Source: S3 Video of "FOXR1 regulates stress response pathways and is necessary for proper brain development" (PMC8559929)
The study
The authors examine a FOXR1 missense variant, M280L (methionine 280 to leucine), found in one child with a severe neurological disorder. They express normal or M280L FOXR1 in cultured cells, with and without stress treatments, and also study mice lacking Foxr1.

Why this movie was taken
It is a high-magnification, live time-lapse of HEK293T cells (a human cell line) transfected with M280L FOXR1 carrying a GFP tag. Green is the GFP-tagged mutant protein; no second marker is described for this movie. As FOXR1 is a transcription factor, signal in nuclei is expected. The caption says the cells were treated with PMA, a drug that activates NADPH oxidase and raises reactive oxygen species (1 µM for 24 h in the paper's other assays); the main text citing the movie does not mention PMA. Single panel; brightness may differ between cells because expression is transient. Frame interval, total duration and scale are not stated for the movie, and no clock or scale bar is visible in the frames supplied.

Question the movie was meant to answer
How is the GFP-tagged mutant protein distributed inside single cells, and does that distribution change over time?

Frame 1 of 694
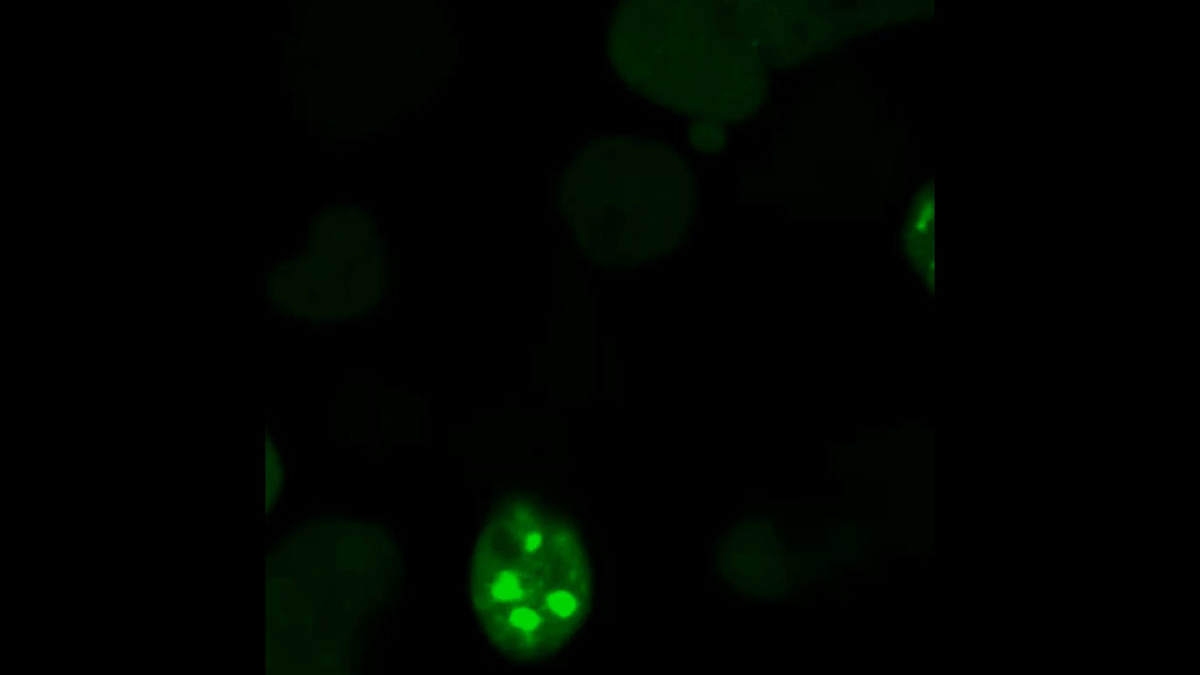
These HEK293T cells are making FOXR1 M280L-GFP from a transfected plasmid, so each cell carries its own dose of the mutant. FOXR1 is a forkhead transcription factor: such proteins are made in the cytoplasm, imported through nuclear pores and bind DNA through a winged-helix domain. Methionine 280 to leucine is a mild chemical swap, but it could still disturb folding, stability or binding. The movie asks where the mutant sits in single cells and whether it moves, possibly under oxidative stress from PMA.

At the start the protein exists in two nuclear states. In the strongest expresser it fills a smooth oval that is most likely the nucleus, as little signal surrounds it, and it is concentrated into four large, irregular bodies plus finer granules over a diffuse pool. In the wider S2 movie of the same cells this nucleus begins finely granular and the bodies grow before this clip opens, so they are probably condensates or aggregates rather than nucleoli; a darker, signal-poor pocket is the likelier nucleolus. Another nucleus, cut off by the field edge, also holds bright bodies. Most other cells show fainter, nearly even ovals of nuclear size, perhaps with too little protein to assemble bodies. One has a small rounded companion, possibly a micronucleus. Beside it, an edge cell is different: the mutant fills its whole tapering cell body. In S2 its body-filled nucleus had just lost its boundary, as when the envelope opens for division.

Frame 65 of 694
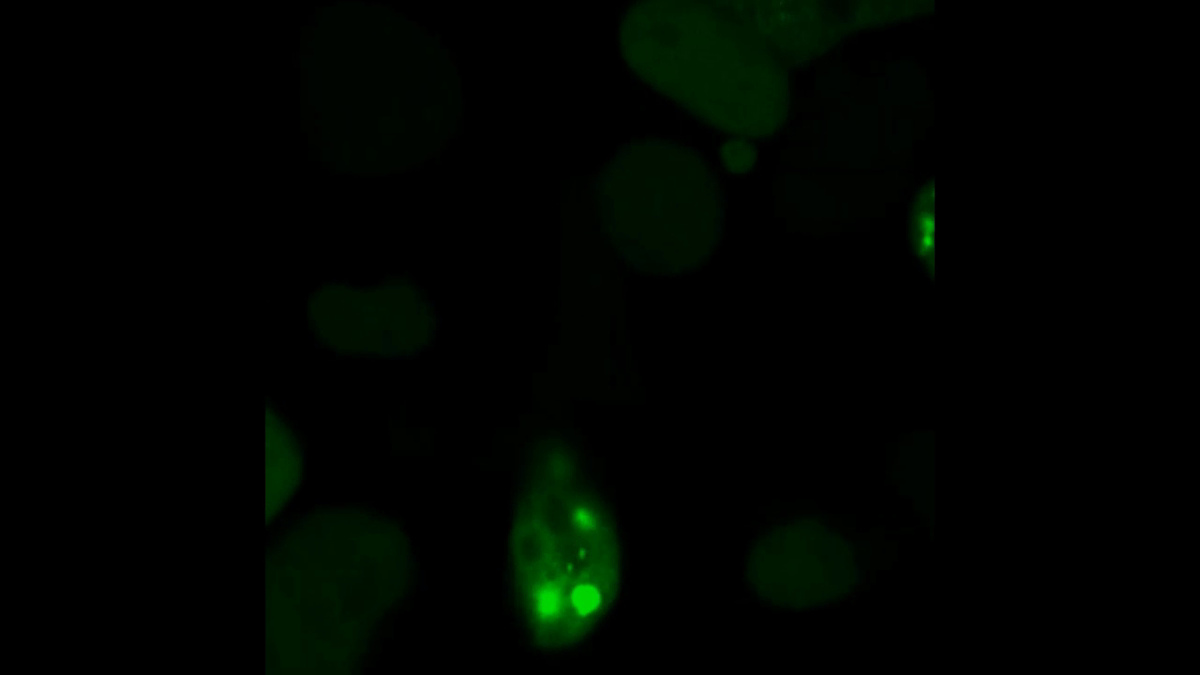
The mutant FOXR1 stays inside the bright nucleus, but its bodies are rearranging. The two lower-left bodies draw together until only one bright mass can be resolved, leaving three large bodies instead of four. Fusion would explain this, but the blurring of one body beforehand means it could equally have moved out of focus or behind its neighbour. The lower-right body persists and becomes rounder, as a fluid condensate would under surface tension, though simple rotation could look similar. A second signal-poor pocket is now clear; both pockets may be nucleoli or vacuoles that exclude the protein.

The nucleus itself lengthens and tapers to a dim, blurred end, probably deformed or tilted as the cell changes shape. Its diffuse pool dims by about a quarter while the bodies also blur, which fits tilt better than loss of protein.

The fainter nuclei stay diffuse and one shows a dark pocket, probably a nucleolus that excludes the mutant. The edge cell remains filled throughout its cell body.

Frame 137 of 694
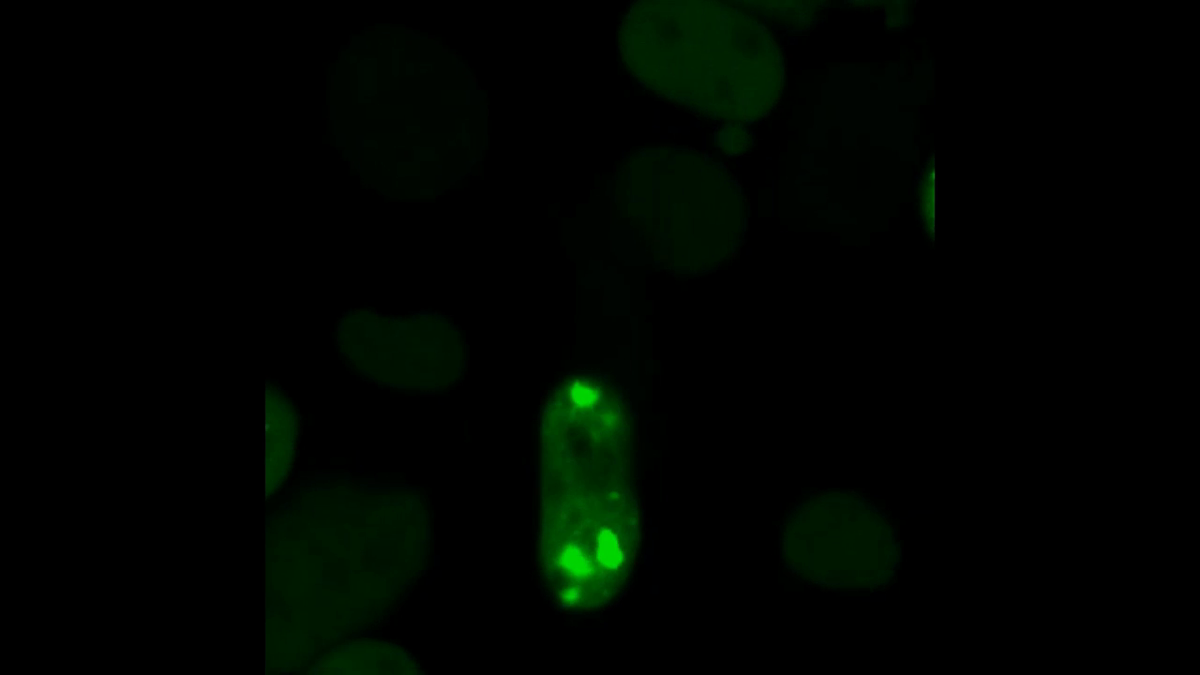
The bright nucleus is lengthening and reorienting, which changes which of its FOXR1 M280L bodies we can see. It gains about a third in length, most of it in the first recorded step, and its tapered, blurred end sharpens until the nucleus is an even rod, as if it had settled flat into the focal plane. A large body now sits at that end, where there was only a dim smudge, and a smaller one appears at the opposite tip. Both go from blurred or absent to sharp, so they more likely came into focus than formed anew, although assembly from the diffuse pool remains possible. The upper of the earlier bodies meanwhile shrinks to a thin streak, probably leaving focus.

My earlier fusion and rounding ideas are weakened: the small body at the lower tip may be the one I thought had merged, and the round body is now elongated and lumpy. The two big neighbours touch no more than before, which suggests slow-relaxing or solid-like material, perhaps aggregate.

The fainter nuclei form no large bodies, and the upper one shows several signal-poor pockets, supporting nucleoli that exclude the protein. The edge cell filled with mutant draws in its tapered process, leaving small protrusions.

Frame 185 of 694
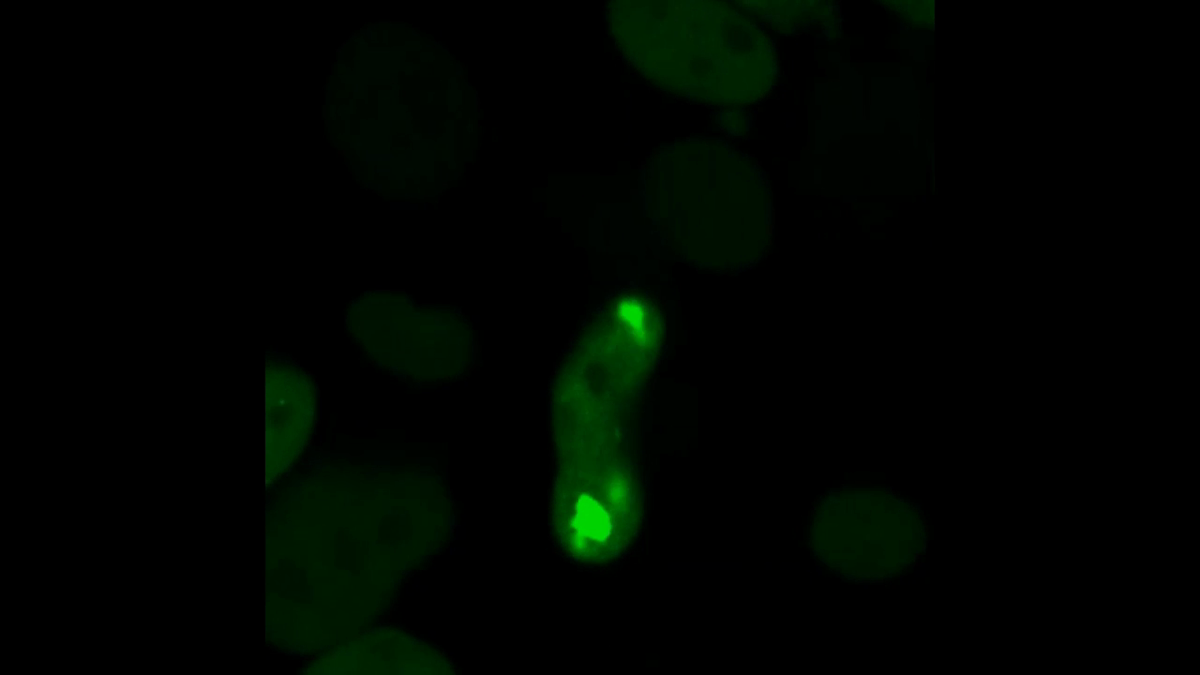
The brightest nucleus is being stretched and bent. It becomes about a fifth longer, gains a shallow waist, and its upper end swings toward the dim neighbour above while the lower end follows. Pulling by the cytoskeleton as the cell moves is a likely cause. Division is less likely: the FOXR1 M280L-GFP pool stays confined and continuous through the waist, and the signal-poor pocket persists. The cell at the field edge gives the contrast. There the mutant already fills the whole cell, and the wider S2 movie shows that cell splitting into two over these images, so mutant spread through the cell can mark division.

The bodies travel with the bright nucleus, the upper one staying at its tip. At the lower end, the left body enlarges as the small one beside it comes into contact and then fades to a dim tail, while its large right neighbour shrinks to a blurred patch. Coalescence could explain the growth, but the blurring suggests some material simply left focus. The big body's ragged outline still argues against a freely flowing droplet.

The fainter nuclei remain diffuse, with their protein-excluding pockets clearer in several.

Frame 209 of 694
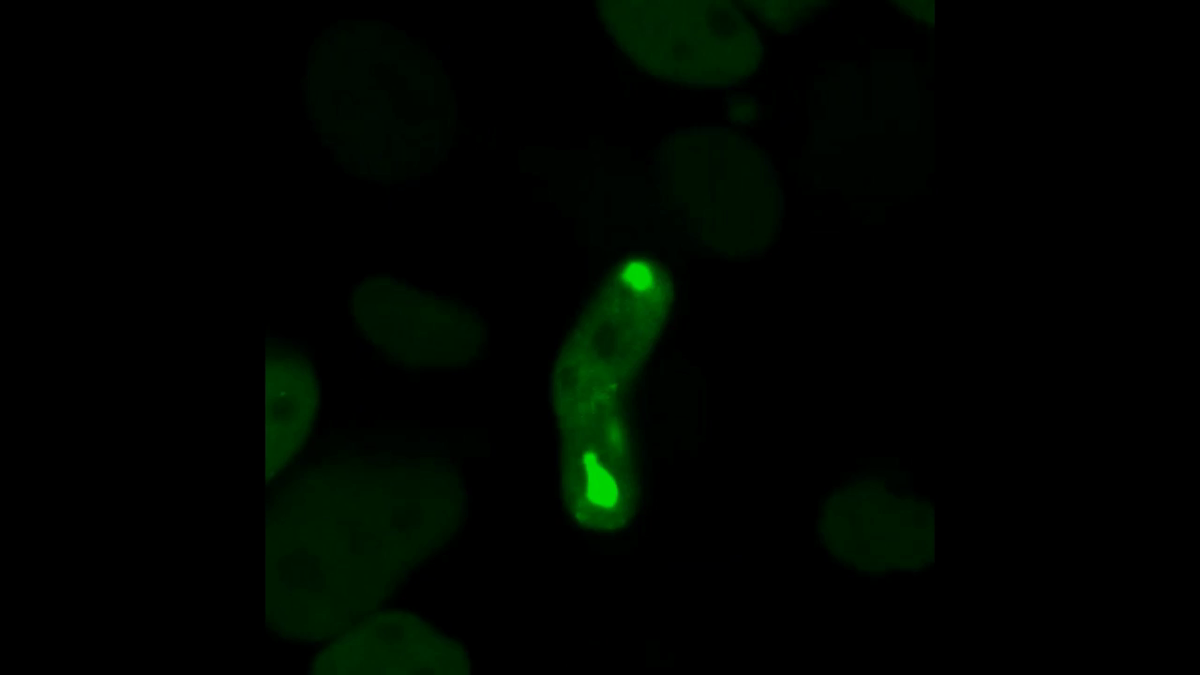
The brightest nucleus bends more sharply and its lower half narrows, while the upper half leans further toward the dim neighbour. Length barely changes, so this looks like bending and squeezing, probably by cytoskeletal forces or surrounding cells. It happens within a single recorded step, so its path is unseen. The FOXR1 M280L pool remains continuous through the bend, with no sign of division.

The bodies change with the nucleus. The large lower one loses its ragged flank and tail and becomes a smooth teardrop with a narrow neck, while the tip body compacts and rounds. My argument from the ragged outline is therefore weaker: soft, deformable material is possible, though a rigid aggregate turning or shifting in focus would also fit. Fine granules and a second signal-poor pocket near the bend could likewise have come into focus.

The fainter nuclei stay diffuse. One loses its indentation as another gains one, so shape changes do not require large bodies.

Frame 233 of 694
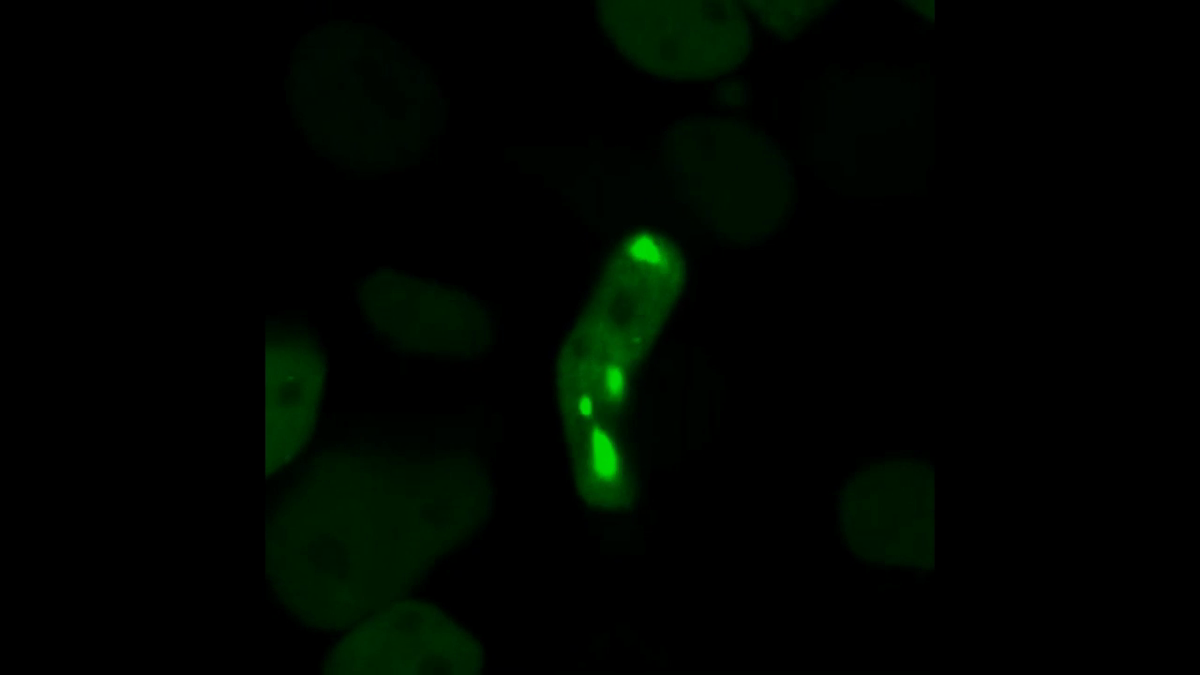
The mutant FOXR1 in the brightest nucleus is now split among more separate bodies. The knob on the neck of the lower teardrop becomes a small body of its own, with the pointed tip of the larger one still facing it. Pinching of soft, stretched material as the lower nucleus narrows would explain this. However, two touching aggregates could also have been pulled apart, or the thin bridge could have left focus. All of this happens within one recorded step, so the break itself is unseen.

The dim patch beside the bend becomes a bright body and shifts toward the upper half relative to its neighbours. It is probably the earlier right-hand body returning to focus, which supports my view that its loss was not dissolution. Meanwhile the lower end blurs and most fine granules vanish, consistent with a tilt.

The diffuse pool and signal-poor pockets persist, so the nucleus still appears intact. The fainter nuclei stay diffuse, and one rounds out its indentation, so that deformation was reversible.

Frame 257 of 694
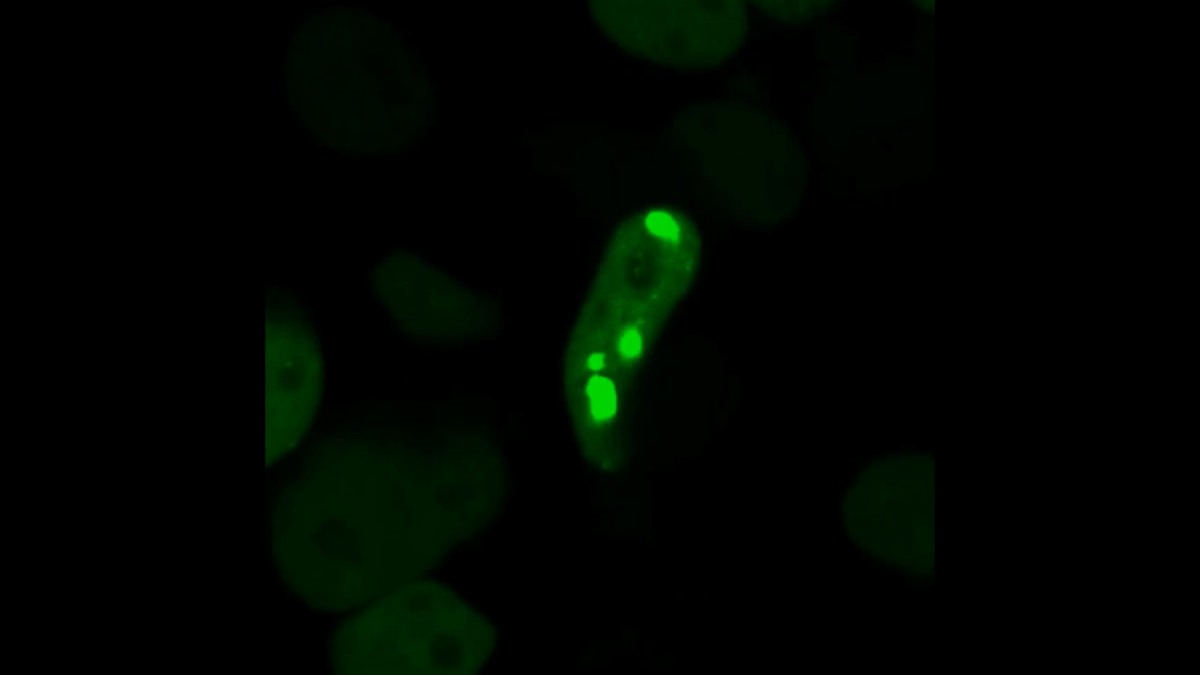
The brightest nucleus recoils from its sharp bend. Within one recorded step it straightens, ending about 8% shorter and clearly broader at its widest, with its lower end tapered and dim. Release of a cytoskeletal or neighbour-imposed load could do this, though some tilt is likely.

The FOXR1 M280L bodies change with it. The lower teardrop loses its pointed neck and becomes shorter and blockier, while the middle body and the small one look rounder. Soft material relaxing as the nucleus widens would fit, but so would solid aggregates turning or refocusing. The lower body's angular, notched outline argues against a fast-flowing droplet. It also sits farther from the lower end, and the small body moves closer without merging; the dark gap between them supports a real separation, at least in this plane.

The main signal-poor pocket looks larger and holds a faint speck, and granules reappear beside it, probably through refocusing. The fainter nuclei remain diffuse, though one tapers into a wedge.

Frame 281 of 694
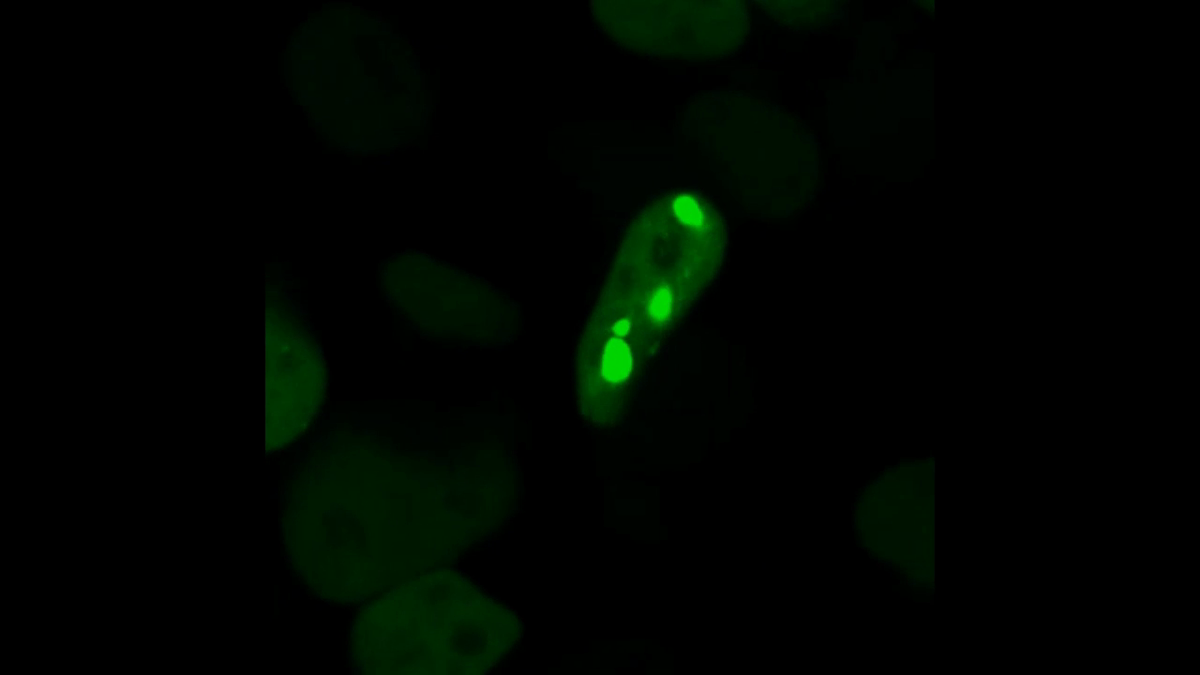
The brightest nucleus keeps relaxing toward a compact rod, as if the load that bent it were still easing. Within one recorded step it shortens and straightens, and its tapered lower end becomes blunt and more evenly filled. Some of this may be levelling in the focal plane, but the middle body moves about a fifth closer to the tip body, so real shortening of the upper half is plausible.

The lower FOXR1 M280L body loses its notch and becomes a smooth egg, which weakens my argument from its angular outline. Slow rounding of a gel-like condensate would fit, as would a rigid aggregate turning. The small body now tapers and almost touches it, yet they stay distinguishable, so merging is not shown. A faint speck beside the narrowed side probably came into focus.

The fainter nuclei remain diffuse, and the wedge-shaped one becomes oval again, so its deformation too was reversible.

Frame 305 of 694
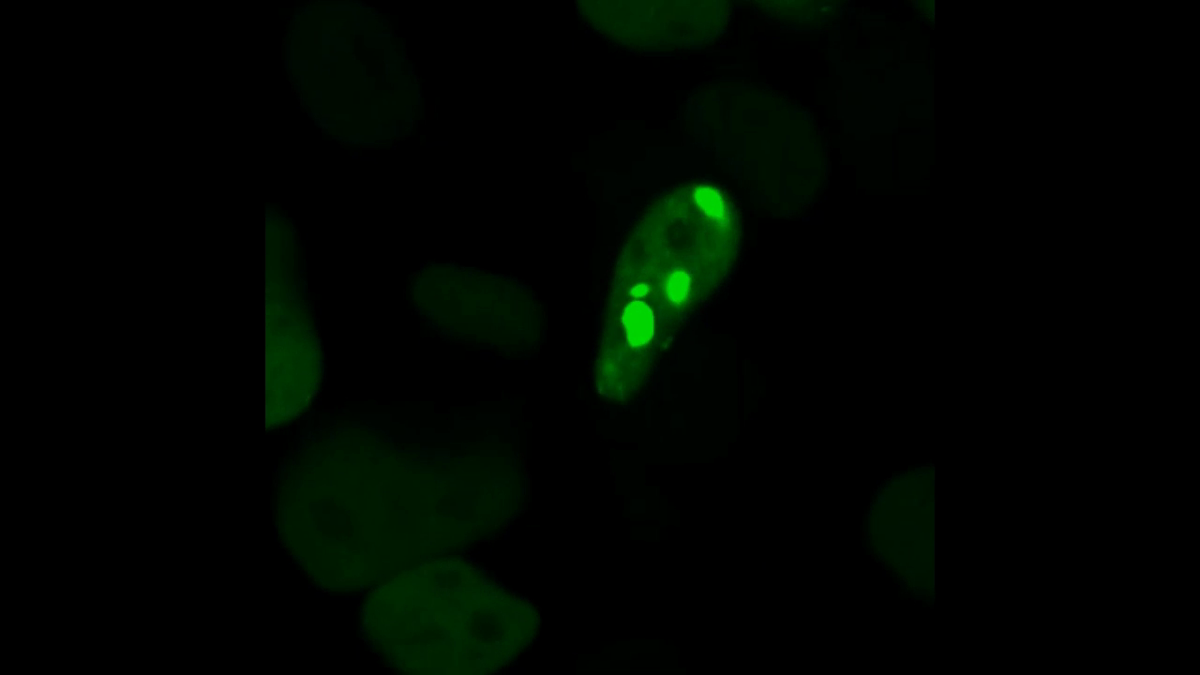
The brightest nucleus stops relaxing evenly and becomes club-shaped: within one recorded step its upper half broadens slightly and its lower half tapers. Uneven squeezing by the cytoskeleton or unlabelled neighbours could push nuclear contents upward. The lower and middle FOXR1 M280L bodies do move closer together, and the lower one sits farther from the narrow end, but tilt may contribute.

The lower body loses its smooth egg outline, gaining a side bulge and a narrower base. This undercuts my suggestion of slow rounding: a lumpy aggregate turning fits well, though a soft body being squeezed is still possible. The small body flattens and turns yet stays separate, so close contact still has not produced visible fusion.

Fine granules sharpen at the lower end, probably through refocusing. The signal-poor pockets and diffuse pool persist, so the mutant remains nuclear. Fainter nuclei shift in different directions, suggesting cell movement beyond simple stage drift, and still form no large bodies.

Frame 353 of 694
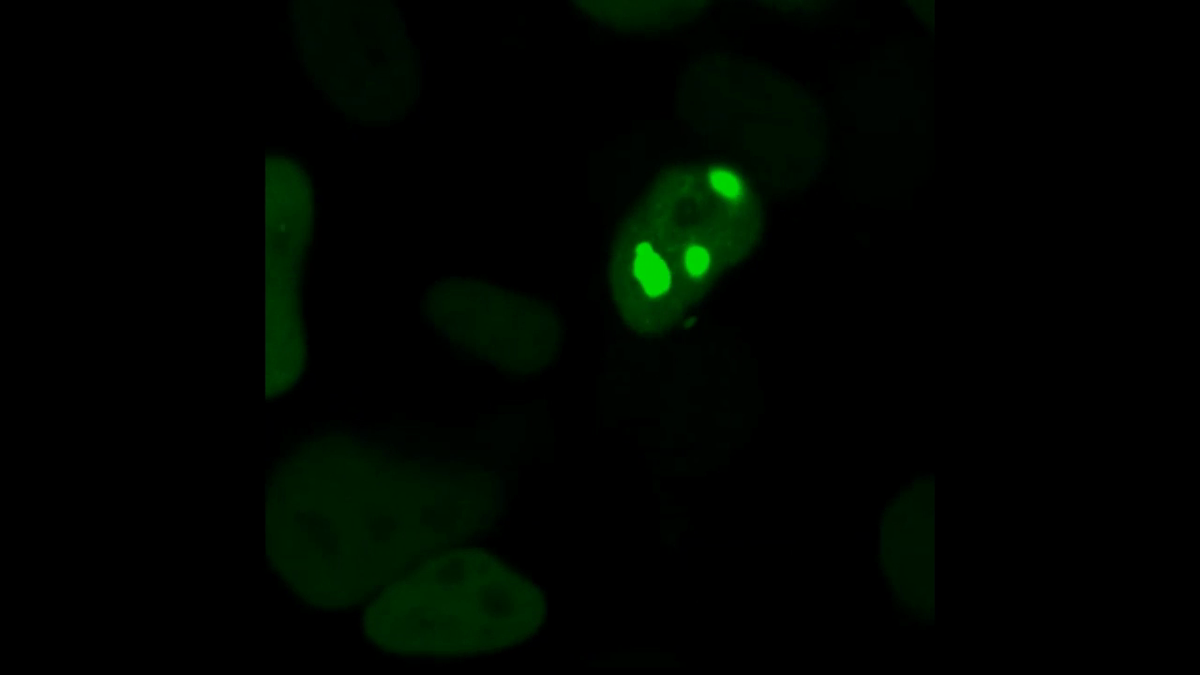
The brightest nucleus is pulling in its narrow lower half and rounding up, as if the uneven squeeze were being released. Over the two recorded steps it shortens by a fifth: first it widens as the lower half draws up, then the tapered end becomes broad and blunt. Tilt may add to this, since the lower granules fade.

The small FOXR1 M280L body joins the large lower one in the first step, and the join survives the second shape change. Shortening probably pressed them together, so contact can now last, unlike my earlier close approaches. The small body stays a distinct knob on a lumpy mass, which suggests sticking or very slow gel-like coalescence rather than liquid fusion. Overlap in depth, or a gap hidden by saturated signal, remains possible.

The diffuse pool starts to fall, by roughly a tenth, although the nucleus is compacting, which should if anything concentrate it. Recruitment into bodies or turnover of soluble mutant could do this. The faint speck, lost at first, reappears just outside the nuclear edge, so it may be a small cytoplasmic aggregate or nuclear fragment. The main signal-poor pocket persists, and the fainter nuclei change shape but remain diffuse.

